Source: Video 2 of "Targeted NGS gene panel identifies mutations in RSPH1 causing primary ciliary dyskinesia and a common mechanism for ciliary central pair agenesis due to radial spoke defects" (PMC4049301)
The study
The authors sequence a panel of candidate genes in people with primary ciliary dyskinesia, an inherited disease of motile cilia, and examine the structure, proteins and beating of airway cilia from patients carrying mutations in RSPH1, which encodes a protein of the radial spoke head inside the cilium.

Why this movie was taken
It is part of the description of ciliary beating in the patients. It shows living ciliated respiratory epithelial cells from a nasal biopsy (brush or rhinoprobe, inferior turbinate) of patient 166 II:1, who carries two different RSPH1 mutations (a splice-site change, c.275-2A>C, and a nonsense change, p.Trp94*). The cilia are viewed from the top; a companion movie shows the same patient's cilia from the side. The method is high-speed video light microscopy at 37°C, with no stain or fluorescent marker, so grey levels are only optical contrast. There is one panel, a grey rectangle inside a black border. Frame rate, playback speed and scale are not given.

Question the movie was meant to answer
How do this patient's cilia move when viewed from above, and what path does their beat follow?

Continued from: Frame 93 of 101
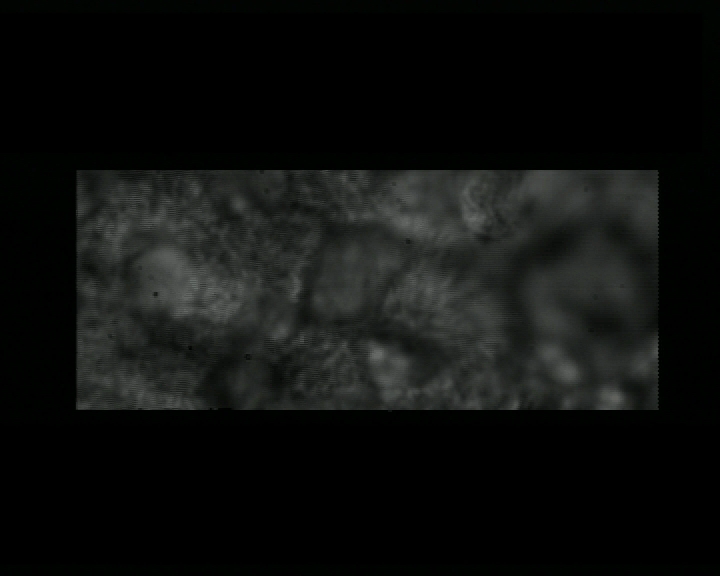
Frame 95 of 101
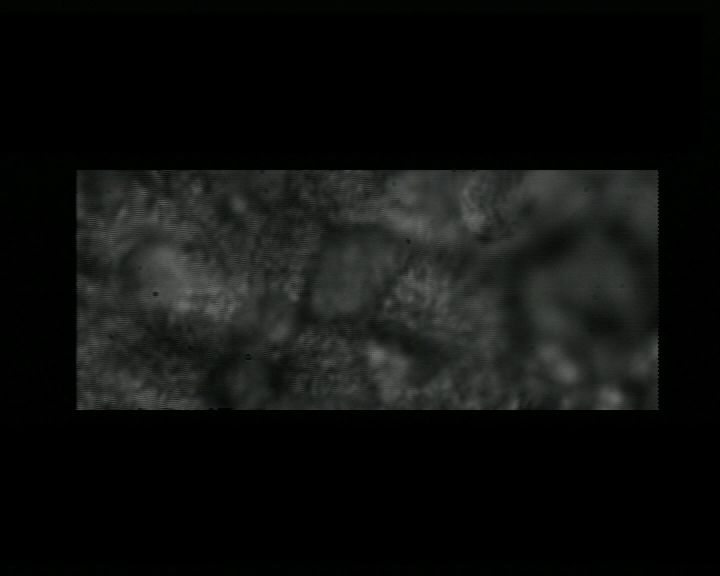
The cilia of the oblique tuft come back to the end-on part of their cycle, 15 frames after they last entered it, so the dynein-driven oscillator has kept time through most of the recording despite the probable loss of functional RSPH1. Shafts standing along the polygonal cell shorten and curl within one frame, then become compact, brighter grains in the next, presumably as they tilt toward the viewer. They hardly shift sideways while doing so, which again marks this as the turning point before the fast leg. Far-side shafts remain faint and slanted, as at this phase before. The order again runs from steep to end-on without backtracking, which fits a tilted loop. However, no tip traces a circle, and an obliquely viewed planar stroke remains possible.

Around the rounded cell, bright patches beyond the shaded margin draw out into slanting streaks, probably neighbouring cilia changing their lean. The rim stays almost unchanged, unlike its clearing at the tuft's previous end-on entry, so that coincidence gains no support as synchrony between cells.

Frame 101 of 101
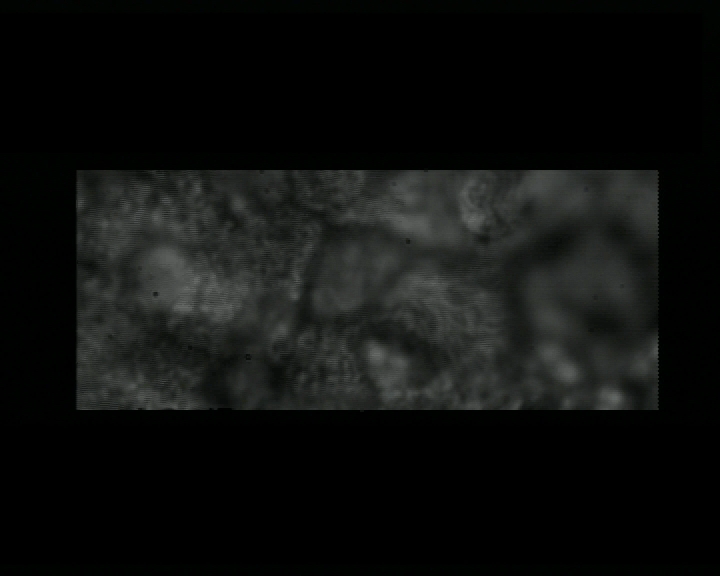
The cilia of the oblique tuft finish the recording by passing from end-on to lying across their cell, so their dyneins still drive a steady beat with little functional RSPH1. Compact speckle persists for about three frames, then brighter grains collect along the tuft's upper edge and sweep away from the polygonal cell as they draw out into crosswise streaks. Within two more frames these become long concentric arches that blur the margin with the fixed polygonal cell. The arches return 15 frames after their last appearance, and the changeover is again quick.

Over the movie the direction in which these cilia move turns through a full circle in every cycle, six times running and always in the same sense, anticlockwise as displayed. A to-and-fro sweep along one line would instead flip between two opposite directions. This best fits a tilted, looping stroke, flattened and uneven in speed, probably because dynein activity is poorly confined to one plane without normal spoke heads. A planar stroke with a high effective and a low recovery path could also trace a loop when seen obliquely, and no single tip is followed. The evidence comes from one cell that is also the slowest: its neighbours repeat about every three to five frames, too coarsely sampled to show their path. Beat frequency and mucus transport remain unmeasured.

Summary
Motile cilia bend because dynein arms slide neighbouring microtubule doublets. Radial spokes and the central pair are thought to confine that activity so the stroke stays nearly planar. This patient's two RSPH1 mutations probably leave little functional spoke-head protein, yet the cilia still beat, so motor force remains. Movement is evident by frame 3, when ciliary speckle rearranges while cell borders stay fixed.

The clearest cilia, an oblique tuft beside a smooth polygonal cell, begin as a fan (frame 1) and return to that pose by frames 16–17. They repeat one order throughout: shafts lie crosswise, steepen along the polygonal cell, then point toward the viewer as compact speckle. Crosswise arches appear near frames 12, 27, 42, 57, 72, 87 and 101, and end-on phases begin near frames 5, 20, 35, 50, 65, 80 and 95. Each pose recurs every 15 frames, without visible backtracking. The bending oscillator is therefore regular, though probably poorly confined to one plane. The tuft is the slow exception: other ciliated cells repeat about every three to five frames. Without a frame rate, beat frequency is unknown, and mucus transport is not seen.

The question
The movie answers this largely for one cell. The cilia move rhythmically, and in the oblique tuft the path is best read as a tilted, flattened loop. The direction of movement turns through a full circle in each of six cycles, always anticlockwise as displayed, whereas a sweep along one line would flip between two opposite directions. Frames 23–35, 52–65 and 82–95 show it best: a quick sweep away from the polygonal cell, a slower broadside swing of the lying shafts, then a return to steep and end-on. Top views of other spoke-head patients with RSPH4A mutations also show rotational beating, against to-and-fro movement in controls (PMC11011699).

No single tip can be followed round a full circle. Healthy tracheal cilia carry their tips higher in the effective than in the recovery stroke (PMC6197291), so a planar stroke viewed obliquely could also trace a loop. The other cells move, but with only about three to five frames per beat their path cannot be read, and no control top view is available here.

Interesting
1. The tuft beats three to five times more slowly than its neighbours, so cells on one sheet hold no fixed phase, which would weaken clearance. Rates could differ because spoke-head loss affects cells unevenly, or because this cell is damaged or tilted. Slow beating has been linked to other spoke-head mutations (PMC11011699). I am fairly confident of the difference, unless the frame rate undersamples the beat. Per-cell frequency at a known, higher frame rate, in patient and control, would test it.

2. End-on tips move two to four times as far per frame as the shafts on the return, after nearly stopping at the turn. The cilia may keep an effective-like and a recovery-like leg within a loop. Confidence is moderate, since tips and lying shafts are not tracked equally well. Three-dimensional tracking of single tips would settle this and the oblique-view alternative.

3. Far-side shafts reach the end-on-like phase about three frames, a fifth of a cycle, after near-side ones. This could be a small metachronal wave within one cell, poorly aligned beat axes, or a domed surface. Confidence is low to moderate. Focal stacks, basal-foot orientation by electron microscopy and bead-flow tracking would test it.

